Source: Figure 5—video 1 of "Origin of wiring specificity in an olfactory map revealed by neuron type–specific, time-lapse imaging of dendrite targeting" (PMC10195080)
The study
The authors label defined types of Drosophila olfactory projection neurons (PNs) in the early pupa and image their dendrites in fixed brains and live brain explants, to ask how the adult olfactory map is first laid out.

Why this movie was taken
It is part of testing a brain explant culture system. A brain was dissected 3 h after puparium formation (APF) and cultured at room temperature. Genotype: run-T2A-FLP; UAS-FRT-myr-mGreenLantern-FRT-3xHalo7-CAAX; VT033006-GAL4. Magenta (Halo tag with JF570 dye) marks anterodorsal-lineage PNs (adPNs); green (mGreenLantern) marks lateral-lineage PNs (lPNs). Both are membrane-targeted labels. Left panel, merge; middle, adPNs; right, lPNs. Labels on the first frame mark cell bodies (asterisks), dendrites (arrowheads), axons (arrows), antennal lobes, mushroom body (MB) calyx and lateral horn (LH). Two-photon stacks (10 µm steps) every 20 min for 22 h; the printed clock (HH:mm:ss) counts time ex vivo. Scale bar 10 µm.

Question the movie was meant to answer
What do the dendrites and axons of the two PN lineages do during culture, and where and when do they change?

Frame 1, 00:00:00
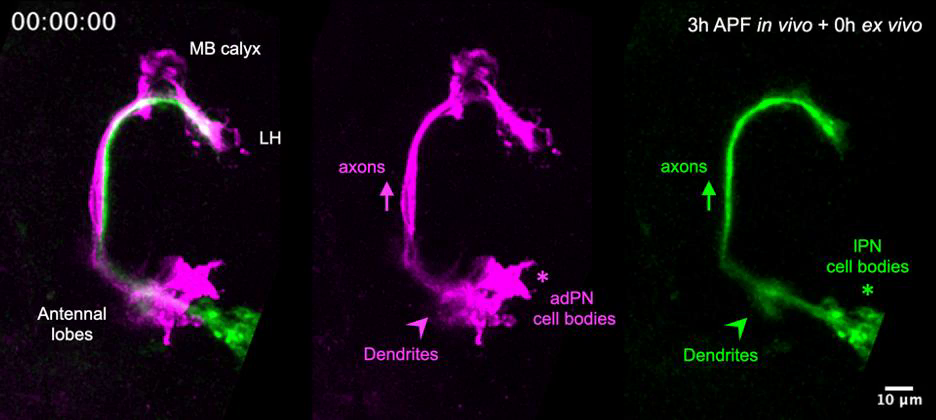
The olfactory projection neurons (PNs) carry odour information from the antennal lobe, where their dendrites receive sensory input, along a curved tract to the mushroom body calyx and lateral horn. In the adult, each PN type wires to a particular glomerulus, and its lineage and birth order help predict which one. PN dendrites begin this map before adult sensory axons arrive at about 24 h APF (PMC7870145), so the experiment asks whether PNs keep developing once the brain is explanted.

At 3 h APF the long-range route is already built: axons of both lineages run from antennal lobe to lateral horn in adjacent, partly separate bundles, adPNs on the outer side of the curve. Their terminals differ. The adPNs have a tall, knotty tuft in the calyx, a short stub on the opposite side of the tract there, and clumped endings in the lateral horn, whereas the lPN bundle carries only a short, faint fringe at the calyx and ends in a faint brush. From other work, some adPNs are embryonic-born, served the larva and prune terminal branches at metamorphosis, while all lPNs are larval-born (PMC7870145); the adPN tuft is therefore probably larval arbor, though one frame cannot show dismantling. In the antennal lobe the lPN dendrites form only a small haze, overlapping a much larger adPN arbor that is densest next to the adPN cell bodies and may also be partly larval. No territories are resolved.

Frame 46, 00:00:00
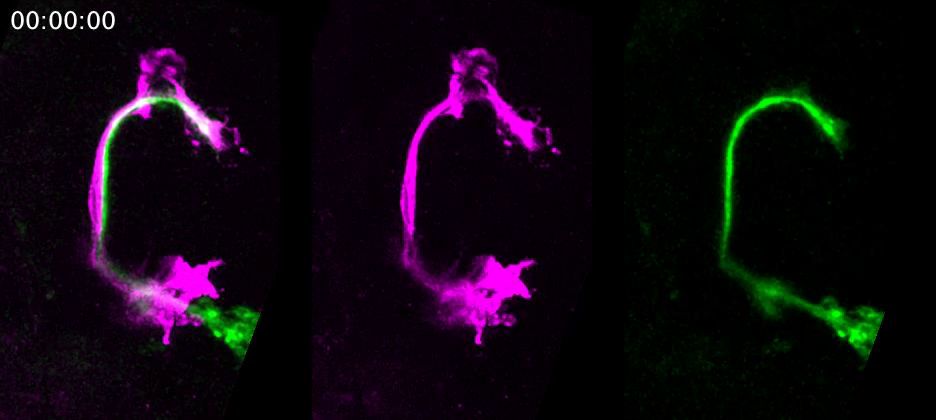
The PNs have not changed: the clock still reads zero and the annotations have simply been removed, so both lineages are seen in the same state and this remains the baseline for the culture.

With the labels gone, the adPN axon tips are easier to see. A rod-like adPN piece and a smaller bead lie just beyond the main lateral horn ending, and thin, faint adPN threads still loop from the ending toward them; a few smaller pieces lie on the inner side of the curve. The lPN tips instead form a continuous, faint fringe. The outer pieces are therefore probably swollen parts of fine larval branches that are still at least partly attached, rather than debris already shed, since embryonic-born PNs are known to prune early in metamorphosis. Some links may be too thin or too far out of plane to resolve between 10 µm optical steps. Pruning would break the threads and leave rounded, isolated pieces; stable or growing branches would keep them connected.

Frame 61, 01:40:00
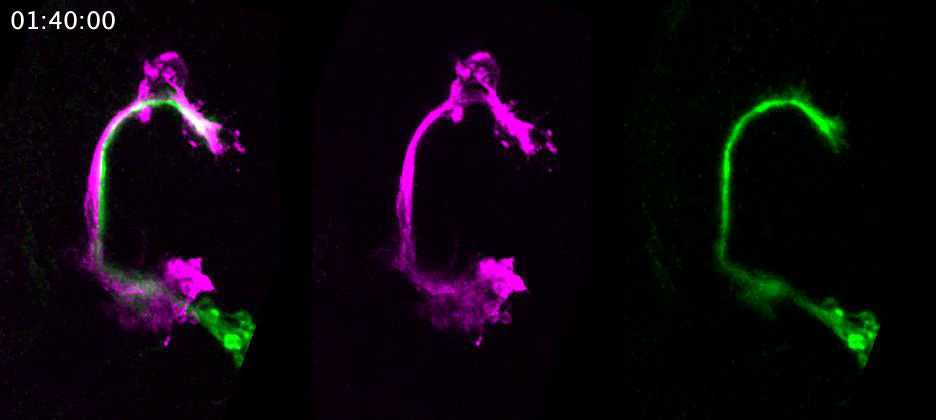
The adPN terminals are beginning to come apart while the axon routes hold steady. At the lateral horn, the rod-like adPN piece beyond the main ending splits into two rounded beads by 1:20, and the thin threads leading to these outer pieces fade, as expected when larval branches of embryonic-born adPNs fragment. The pieces stay close to where they formed, so clearance has not followed yet. The adPN calyx tuft also looks slightly more beaded.

In the antennal lobe, the dense adPN arbor beside the cell bodies fades strongly, leaving a broader, more even haze. Part of this may be larval dendrite loss, but the lPN haze dims at the same time, so a depth shift or settling of the brain contributes. The beaded adPN stalk below the arbor shrinks to a bead on a thread. The adPN cell body cluster loses its longest projection by 1:00 but stays angular; cell loss is not shown.

The lPN fringe at the calyx is only slightly taller and spikier than at the start, probably filopodia or early collateral branches.

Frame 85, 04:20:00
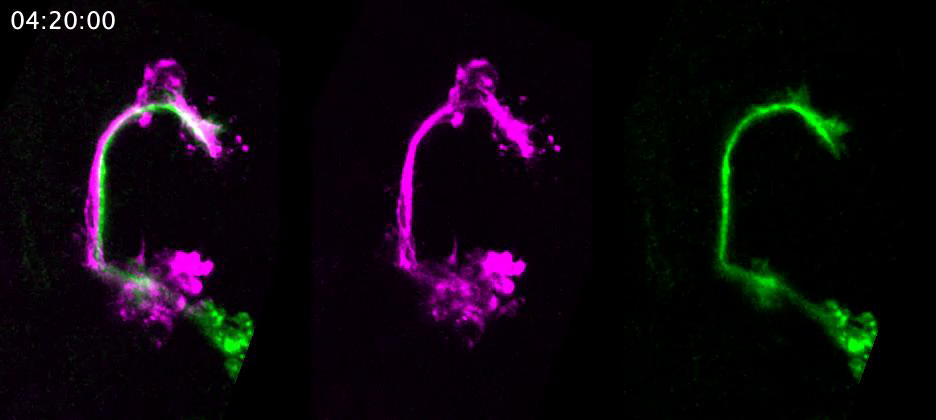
The lPN axons have started to elaborate their lateral horn ending while adPN branches there fragment. From about 3:00 the single lPN tip splits, sending a short new prong away from the line of the tract, and the lPN fringe near the calyx lengthens into clearer spikes, favouring real collateral outgrowth. Beside them, the outer adPN pieces become rounder and more isolated, strengthening the fragmentation reading, but they are not cleared.

In the antennal lobe, the adPN haze breaks into bright clumps and puncta from about 2:40, while lPN dendrites form a denser tuft with short spikes beside the tract entrance. Larval dendrites of embryonic-born adPNs are known to be pruned in early metamorphosis and larval-born adPNs grow new ones, and this shared label cannot separate them. However, both lineages brighten together at 2:40, and both trunks sharpen together near the lobe at 3:40 to 4:00, so depth shifts make these changes look more abrupt. The beaded adPN process below the haze loses its thread after 3:20 and leaves an isolated punctum, as fragmentation would.

The adPN cell body cluster stays angular until about 2:40 and resolves into rounded lobes by 3:20, probably as the tissue relaxes after dissection.

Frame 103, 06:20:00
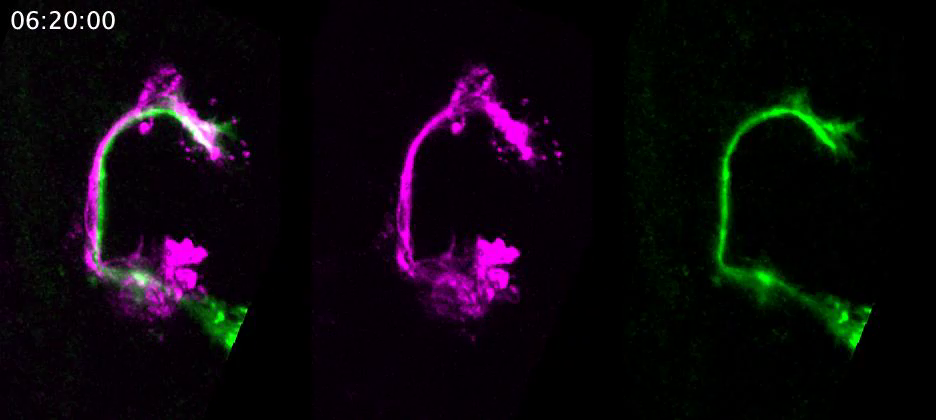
The adPN arbor in the calyx is probably being dismantled while the trunk axons stay intact. The tuft becomes shorter and more granular over these two hours, and the short adPN stub on the other side of the tract at the calyx rounds into a ball that hangs from a thin neck by about 6:00, although both lineages keep continuous bundles to the lateral horn. Such local loss fits pruning of embryonic-born adPNs, which in other work remove terminal branches and later regrow them (PMC7870145). The rounded adPN pieces beyond the lateral horn ending persist, so any debris clearance there is slow.

The lPN axons behave differently: the new prong at their lateral horn tip lengthens and others splay beside it, so the ending covers roughly a third more area than at 4:20, and the collateral spikes near the calyx grow taller. This favours exploratory growth.

In the antennal lobe, adPN dendrites stay clumpy until 6:00, then abruptly look like a finer mesh as the adPN cell bodies change outline and more lPN cell bodies leave the field. Such simultaneous jumps suggest the brain shifted, so neither sudden dendrite remodelling nor clearance is established. The lPN dendrites keep a bright knot near the tract, and their surrounding haze widens until 5:40, before that shift.

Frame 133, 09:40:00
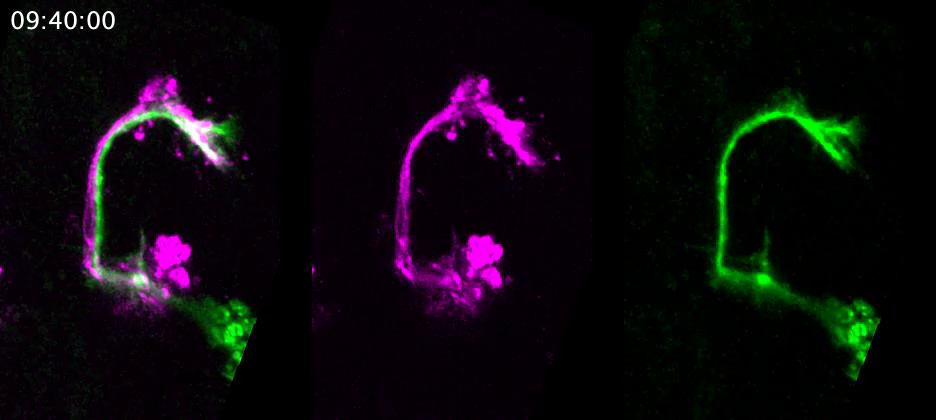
The embryonic-born adPNs are probably continuing to prune, and some of their debris is now being cleared. The adPN calyx tuft reaches its lowest height by about 9:00, and the outer pieces beyond the lateral horn ending drop from about six to two or three, while the trunk axons stay continuous. A few pieces inside the tract's curve and the rounded ball at the calyx remain. In the antennal lobe, the adPN haze on the side away from the tract entrance holds its extent until about 8:00 and then shrinks, whereas adPN processes on the side toward the cell bodies persist. The adPN trunk also dims, so weaker label may exaggerate the loss. In other remodelling circuits, such as the mushroom body, glia engulf such debris, but they are unlabelled here.

The lPNs are growing instead. Their calyx collaterals form a bushier fringe, and by 9:40 their lateral horn ending covers about 1.4 times its area at 6:20, with denser, longer prongs. At the antennal lobe, lPN processes arch clearly beside the tract entrance by 8:00, and a thin lPN spike appears at about 7:00 and strengthens through 9:40 beside the adPN cell bodies. An adPN process already occupied that line and remains beside the spike, so the lPN process may be following it; whether it is a dendrite is unclear.

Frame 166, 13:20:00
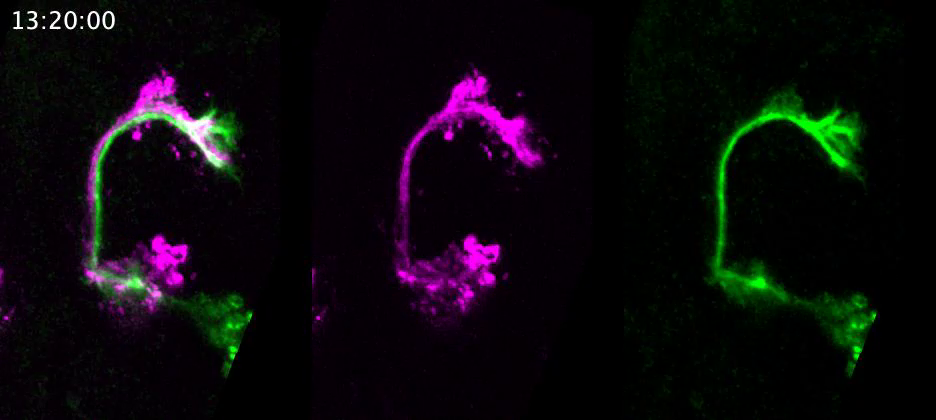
The adPN axon terminals are probably switching from pruning to regrowth. In the calyx, the shrunken adPN tuft fills in from about 11:00 with dense, bright clumps while the adPN trunk below it dims, so stronger labelling overall cannot explain the gain. At the lateral horn, a faint adPN haze begins to spread from the main ending at about 12:40, within the area the lPN arbor already occupies. In other work, embryonic-born PNs re-extend axons here along neurites of larval-born PNs (PMC7870145), though late-born adPNs could also contribute. Most outer adPN pieces are gone by 12:40, but the cluster inside the tract's curve remains, so clearance is uneven.

The lPN lateral horn prongs consolidate into thicker forked branches, with fine filaments beyond the tips by 13:20: stable branching plus continued probing.

In the antennal lobe, the adPN haze on the side away from the cell bodies keeps shrinking to about 12:40, while a granular adPN mesh persists toward the cell bodies. The lPN dendrites hold their extent along the tract entrance, overlapping this mesh without clear territories. The lPN spike beside the adPN cell bodies fades from 11:20 and is gone by 13:20, so it was probably an exploratory process that retracted. The loose adPN strand along the lower tract dims with the trunk but can still be traced.

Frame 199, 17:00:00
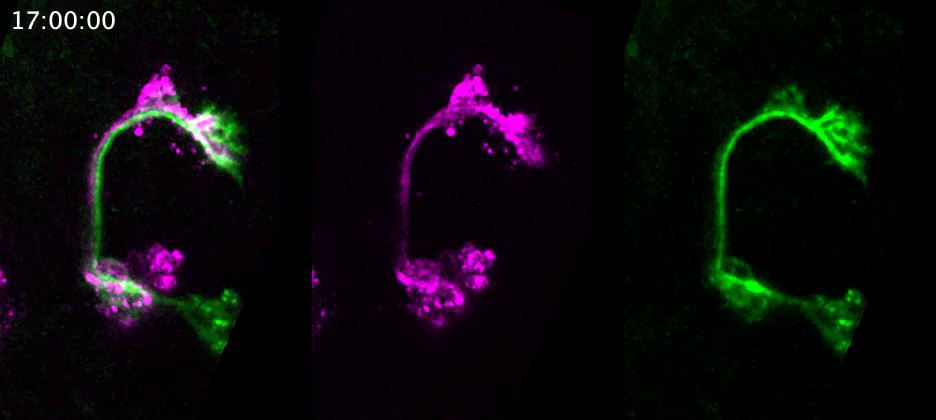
The PN dendrites are probably entering a growth phase in the antennal lobe. From about 14:40 a fan of lPN dendrites spreads from the bright band at the tract entrance into the lobe, away from the cell bodies, and covers about a third more area by 16:00 to 16:40 than at 13:20. On the opposite side, lPN processes form a rounded loop beside the tract entrance from 13:40, where an arch lay earlier; adPN processes line the same loop from about 14:20, and it is still clear at 17:00. The lineages therefore still overlap. Within the lobe, adPN puncta become larger and rounder by 17:00, mainly among the lPN fan. They may be debris gathered into phagosomes, or dendritic swellings.

At the lateral horn, the few lPN prongs fill in progressively with finer side branches, while the calyx collaterals become a denser, spiky bush. The adPN endings also fray into a finer brush, almost entirely within the lPN arbor, and the adPN calyx tuft stays dense and regains height, so adPN growth now accompanies pruning, although the pieces inside the tract's curve remain.

The adPN trunk dims near the antennal lobe and is only just traceable there by 17:00; bleaching, dye dilution or a depth change could explain this, as could the sudden dimming of adPN cell bodies after 16:20. Neither shows axon or cell loss.

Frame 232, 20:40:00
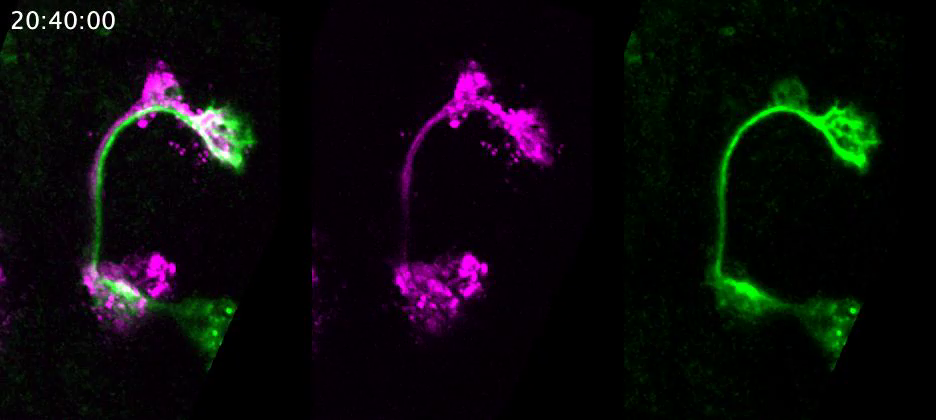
The PN axons are probably shifting from exploratory outgrowth to filling in their target areas. At the lateral horn, the longest lPN filament withdraws by about 19:20, while the nearby prong thickens to a blunt end and side branches knit into a denser mesh. The adPN ending grows too: it covers roughly 40% more area than at 17:00, over 90% of it inside the lPN arbor, so the later-growing adPN axons may be using that arbor as a guide. In the calyx, the lPN collaterals lose their spiky outline by 17:40 and form a rounded dome. The adPN tuft lies against one side of it, and by about 19:20 both lineages border the same small hollow, perhaps calyx tissue unlabelled here. Small adPN pieces remain inside the tract's curve, slightly more scattered, so debris is still not cleared.

In the antennal lobe, the lPN dendrites keep a bright band but also spread as a mesh beneath it, reaching their widest at about 18:40 and then receding slightly; the adPN arbor expands over the same region. Lasting dendrite growth is likely, though depth shifts add to these swings. The loop beside the tract entrance fades after 18:00, so it need not mark a neuropil boundary. Ring-like adPN profiles of cell-body size appear nearby from about 18:20, probably somata brought into depth. Some adPN cell bodies brighten briefly at that time, which favours a depth change over loss. The adPN trunk near the lobe sinks almost to background by 20:00 while the lPN trunk stays continuous.

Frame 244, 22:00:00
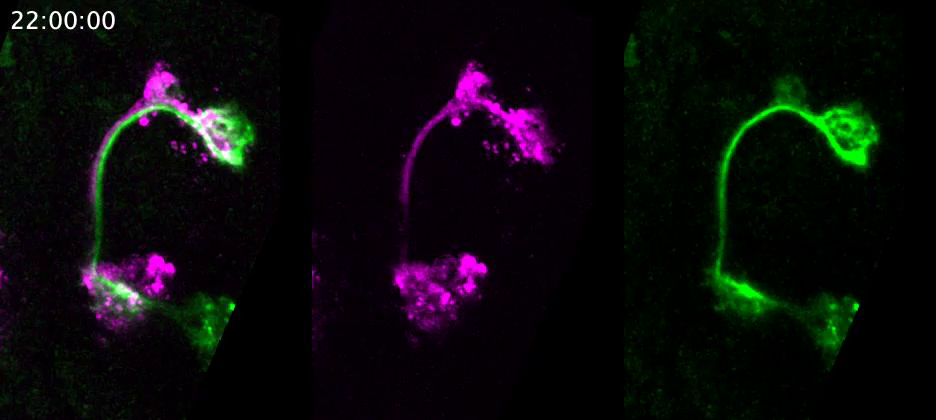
The lPN axons have nearly stopped expanding and are probably consolidating their lateral horn arbor. The arbor was already a mesh at 20:40; by 22:00 its last prominent spike has shortened, its outline is a little smoother and its area is only about 4% larger, with small unlabelled gaps still enclosed. Branches thus appear to fill in a territory rather than push past it. The blunt lower prong stays bright, and the calyx dome changes little. The adPN brush keeps its place within the lPN arbor.

In the antennal lobe, the large adPN puncta become less distinct and the arbor looks more finely granular, with no clear change in overall extent. Debris removal or dendrite remodelling could do this, but so could a small depth shift. The lPN dendrites remain a bright band with a fainter mesh beneath it, inside the wider adPN arbor. Pieces inside the tract's curve and the rounded ball at the calyx persist, so debris clearance remains incomplete after 22 h, perhaps slowed in culture.

Overall, the lPN trunk stayed continuous throughout. The adPN trunk is lost to background near the lobe at the end, where its label had been fading for hours, so its continuity there is not shown. Terminals and dendrites were remodelled locally: adPNs mixed probable pruning with regrowth, whereas lPNs mainly added branches. Distinct dendritic territories are not resolved here.

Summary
Olfactory PNs link the antennal lobe, where their dendrites receive input, to the mushroom body calyx and lateral horn. In this explant the long-range routes held while both lineages remodelled their ends. The lPNs mainly grew: a short calyx fringe already present at 0:00 became a bushy fringe by 9:40 and a rounded dome by 17:40. Their lateral horn tip forked from about 3:00, and the arbor expanded about fourfold into a compact mesh that levelled off after about 19:00. The adPNs probably lost branches first and regrew later. A rod beyond their lateral horn ending broke into beads by 1:20, a stub at the calyx rounded into a ball by 6:00, and the calyx tuft shrank until about 9:00. The tuft then filled in from about 11:00, and the lateral horn ending roughly doubled in area from about 12:40, almost entirely inside the lPN arbor. In the antennal lobe, the adPN haze became clumpy from 2:40, shrank to about 12:40 and expanded again from about 14:40, when lPN dendrites also fanned out beneath their band. Known early pruning and re-extension of embryonic-born adPNs (PMC7870145) explains this best, but embryonic- and larval-born cells share one label.

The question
The movie answers partly. For axons it is fairly clear: the routes stay in place while terminals change. The lPNs enlarge their calyx collaterals (0:00 to about 17:40) and lateral horn arbor (3:00 to about 19:00; compare 0:00, 9:40, 17:00 and 22:00). The adPN changes fit pruning followed by regrowth, but individual branches cannot be followed, and the adPN trunk fades to background near the lobe by the end, so its continuity there is not shown. For dendrites, a large adPN arbor overlapping a small lPN haze at 0:00 becomes, by 17:00–22:00, an lPN band and mesh within a wider adPN arbor. Depth shifts, fading label and 10 µm optical steps make dendritic timing uncertain, and the movie resolves neither separate lineage territories nor dendrite targeting by PN type. Without a matched in vivo series, it cannot show that culture timing is normal.

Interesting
1. The adPN lateral horn ending does not expand until about 12:40, some nine hours after the lPN arbor starts growing, and over 90% of it then lies within the lPN arbor. The order is fairly certain; that lPN axons guide adPN regrowth is a guess, although embryonic-born PNs are reported to follow larval-born neurites (PMC7870145). Ablating or delaying lPNs, with embryonic- and larval-born adPNs labelled separately, would test it.

2. Clearance of rounded adPN pieces is uneven: most beyond the lateral horn ending are gone by 12:40, but those inside the tract's curve and the ball at the calyx persist to 22:00. They may be debris held in glia, with clearance perhaps slow in culture; moderately sure. Labelling glia and acidic compartments, blocking the engulfment receptor Draper, and comparing fixed brains of matched age would test this.

3. A thin lPN process beside the adPN cell bodies appears at about 7:00, strengthens to 9:40 and disappears by 13:20, on a line where an adPN process was clear from about 3:20. It could be transient exploration along a shared substrate. Its appearance is clear, but its identity and retraction are uncertain because of drift. Sparse single-cell labelling with finer optical steps would decide.

